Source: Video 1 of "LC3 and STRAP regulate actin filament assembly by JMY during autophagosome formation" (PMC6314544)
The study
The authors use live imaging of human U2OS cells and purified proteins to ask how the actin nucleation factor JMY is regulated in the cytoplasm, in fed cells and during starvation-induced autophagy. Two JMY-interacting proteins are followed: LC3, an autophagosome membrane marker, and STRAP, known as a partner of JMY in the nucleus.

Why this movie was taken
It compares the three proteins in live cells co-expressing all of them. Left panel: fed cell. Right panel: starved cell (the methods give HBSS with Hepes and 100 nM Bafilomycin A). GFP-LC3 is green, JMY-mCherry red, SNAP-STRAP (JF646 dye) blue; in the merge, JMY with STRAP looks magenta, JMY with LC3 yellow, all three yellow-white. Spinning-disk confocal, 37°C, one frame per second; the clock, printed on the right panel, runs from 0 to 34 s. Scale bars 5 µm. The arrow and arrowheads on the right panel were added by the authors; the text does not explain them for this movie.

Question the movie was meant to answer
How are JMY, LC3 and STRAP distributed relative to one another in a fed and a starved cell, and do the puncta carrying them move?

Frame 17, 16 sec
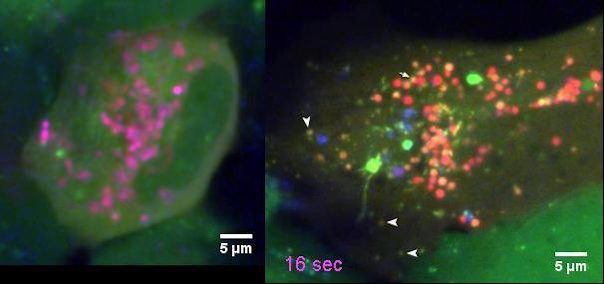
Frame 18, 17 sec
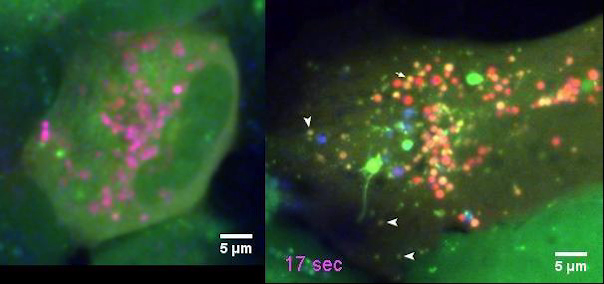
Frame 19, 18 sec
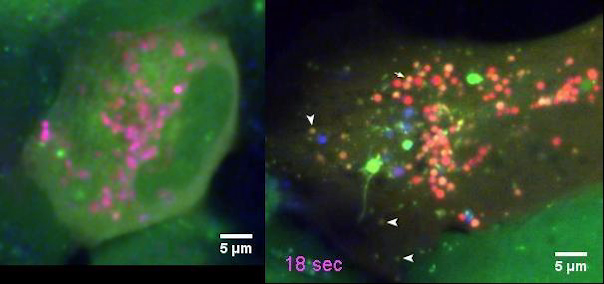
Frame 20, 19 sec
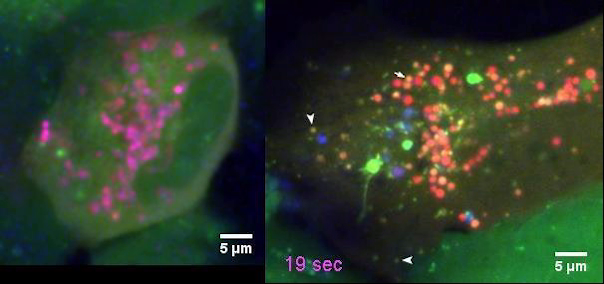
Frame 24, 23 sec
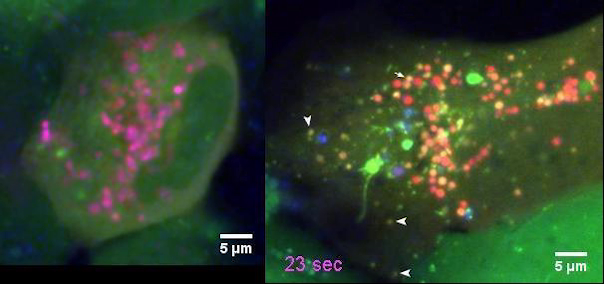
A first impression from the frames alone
Two JMY puncta swing around a nearly fixed STRAP body within about a second. Seen: both JMY puncta lie on the margin side of STRAP until 20 s. By 21-22 s they have gone round to its other side in the same rotational direction, while the STRAP body keeps almost the same place and the signals stay separate. Inference: the group may act as a hinged assembly driven by off-centre force, or slip on a STRAP pivot. Release from a tether at the cell margin could also trigger it. Large JMY puncta elsewhere show no comparable jump.

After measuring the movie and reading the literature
JMY pair sweeps around a turning STRAP body
In one cluster in one starved human cell, two vesicles coated with the protein JMY swept almost 3 micrometres around a neighbouring body marked by STRAP within 2–4 seconds, and the STRAP body turned and shifted too, so it was not a fixed pivot; what moved them is untested.

In starved cells the paper describes JMY moving on LC3 membranes and staying still where it sits with STRAP. At the lower edge of the one starved cell in Video 1 is one cluster: a STRAP body carrying two LC3 spots, with two large JMY puncta beside it. The separate channels of Fig. 1A show JMY and STRAP side by side here, not on one object.

The untested parts come first. There is no depth information, no actin or microtubule label and no mutant. Contact and force cannot be established, and there is one event.

The movement itself is real. From 19 to 22 s on the clock the brighter JMY punctum travels about 2.8 µm round the margin side of STRAP, with steps of 1.7 and 1.1 µm in successive seconds, its bearing changing by about 130°. The second punctum, which had crept the same way before, advances about 70°. Colour ratios and widths keep them apart, and neither the whole panel nor the JMY group just above shifts.

STRAP is not a fixed pivot. Its LC3 spots serve as a compass: the axis is 27±8° for 17 frames, reaches 46-48° just before, peaks at 101° at 22 s and returns to about 55°, while the body shifts about 0.6 µm. The second JMY punctum leaves it, its distance about doubling. This fits a moving pair dragging or pushing a neighbour that slips and turns back. But a nearby LC3 object also starts upward one to three seconds later, so a local pull on several objects remains a serious rival.

The driver is open. The peak speed exceeds the paper's track speeds, yet track averages do not rule out a brief actin burst. In Video 6, sudden jumps of JMY puncta were 21 in 3634 punctum-steps without the Arp2/3 inhibitor CK666 and none in 7806 with it. That is one field per condition, unequal in magnification, but it speaks against dismissing actin.

Jumps are not special to this cluster. A smaller one occurs in the same cell (2 of 1986 punctum-steps in all), and fast-moving JMY puncta appear in Videos 2, 4 and 6. The swing was not found in Video 3, the only other STRAP movie opened (0 of 1602).

The paper does not describe this event, though it reports saltatory puncta and Fig. S1D shows a JMY/LC3 punctum relocating beside a STRAP body. Abrupt turns of single transported endosomes are known. What remains new is one example of a STRAP body turning transiently as JMY vesicles pass it: of modest interest until counted in more cells.

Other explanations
1. STRAP as a hinge or slipping pivot (first reader), about 8%. For: A stays at 7-10 px while turning about 130°. Against: STRAP turns and shifts, B's distance about doubles.
2. Passage without contact, or shared local pull or flow, about 30%. For: no z data; the left LC3 object moves upward 1-3 s later; B separates. Against: the STRAP axis turns during the pass after 17 fairly stable frames; the JMY group above and the neighbouring cell do not move.
3. Rigid rotation of the whole cluster, about 4%. Against: A +130°, B +70°, STRAP about +8° net; distances change.
4. Artefact (splice, drift, swap, defocus), about 3%. Against: registration, widths, colour ratios.
The remaining 5% is unassigned.
Drivers, which cut across these: actin comet or actin-dependent burst about 40% (for: CK666 contrast; against: speed above the published range, no actin label); microtubule motor about 30%; release of tension about 30% (both untested).

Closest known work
Nearest for this object: PMC6314544 (source, opened). Same: saltatory JMY/LC3/STRAP puncta, and Fig. S1D relocation beside STRAP. Differs: no orientation of a STRAP body, no fast pass.
Nearest for turning: PMC11304332 (opened), abrupt discontinuous angular displacements of endosomes in pause and run, attributed to motor exchange. Differs: nanorod in a single endosome, no cluster.
PMC5638882 (opened): nanorod cargo makes a big turn in a pause, attributed to track switching. Differs likewise.
PMC8774281 (opened): lysosomes alternate bursts and pauses; cargo co-moves. No organelle turning a neighbour.
PMC4674899 (abstract only): endosomes stall against an elastic tether and detach; a lead only.
PMC4532831 (abstract only): JMY on autophagosomes.
Left as new: one case of a STRAP body turning transiently while apposed JMY vesicles pass it.

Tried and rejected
- Nearest-neighbour linking: missed A's 10.8 px step; not used for absence.
- First fast-loss detector: found the event, but three of its other four Video 1 hits were the authors' arrows.
- Masked, wider-filter detector: missed the known event; discarded.
- Masked, corrected detector: finds the known event. Events/steps: Video 1 starved 2/1986, fed 1/906, Video 2 5/2079, Video 3 0/1602, Video 4 4/614, Video 5 0/1640, Video 6 6/5975. Thresholds are in display units and pixels, so rates are not comparable between movies. Video 2 and 6 hits were viewed: mostly moving or reshaping puncta, including JMY puncta that clearly move. Video 1 fed hit not viewed.
- Video 4 track: steps 7.3, 5.0, 9.1 px at f8-11; the 9.1 px step is distorted by arrow masking (frames in a check show about 5-8 px per frame), so about 1 µm/s.
- My earlier statement that published speeds disfavour actin was weakened after the CK666 result.
- Frame 35 fit failed, excluded. STRAP blue centroid is contaminated by red; LC3 spots used instead.

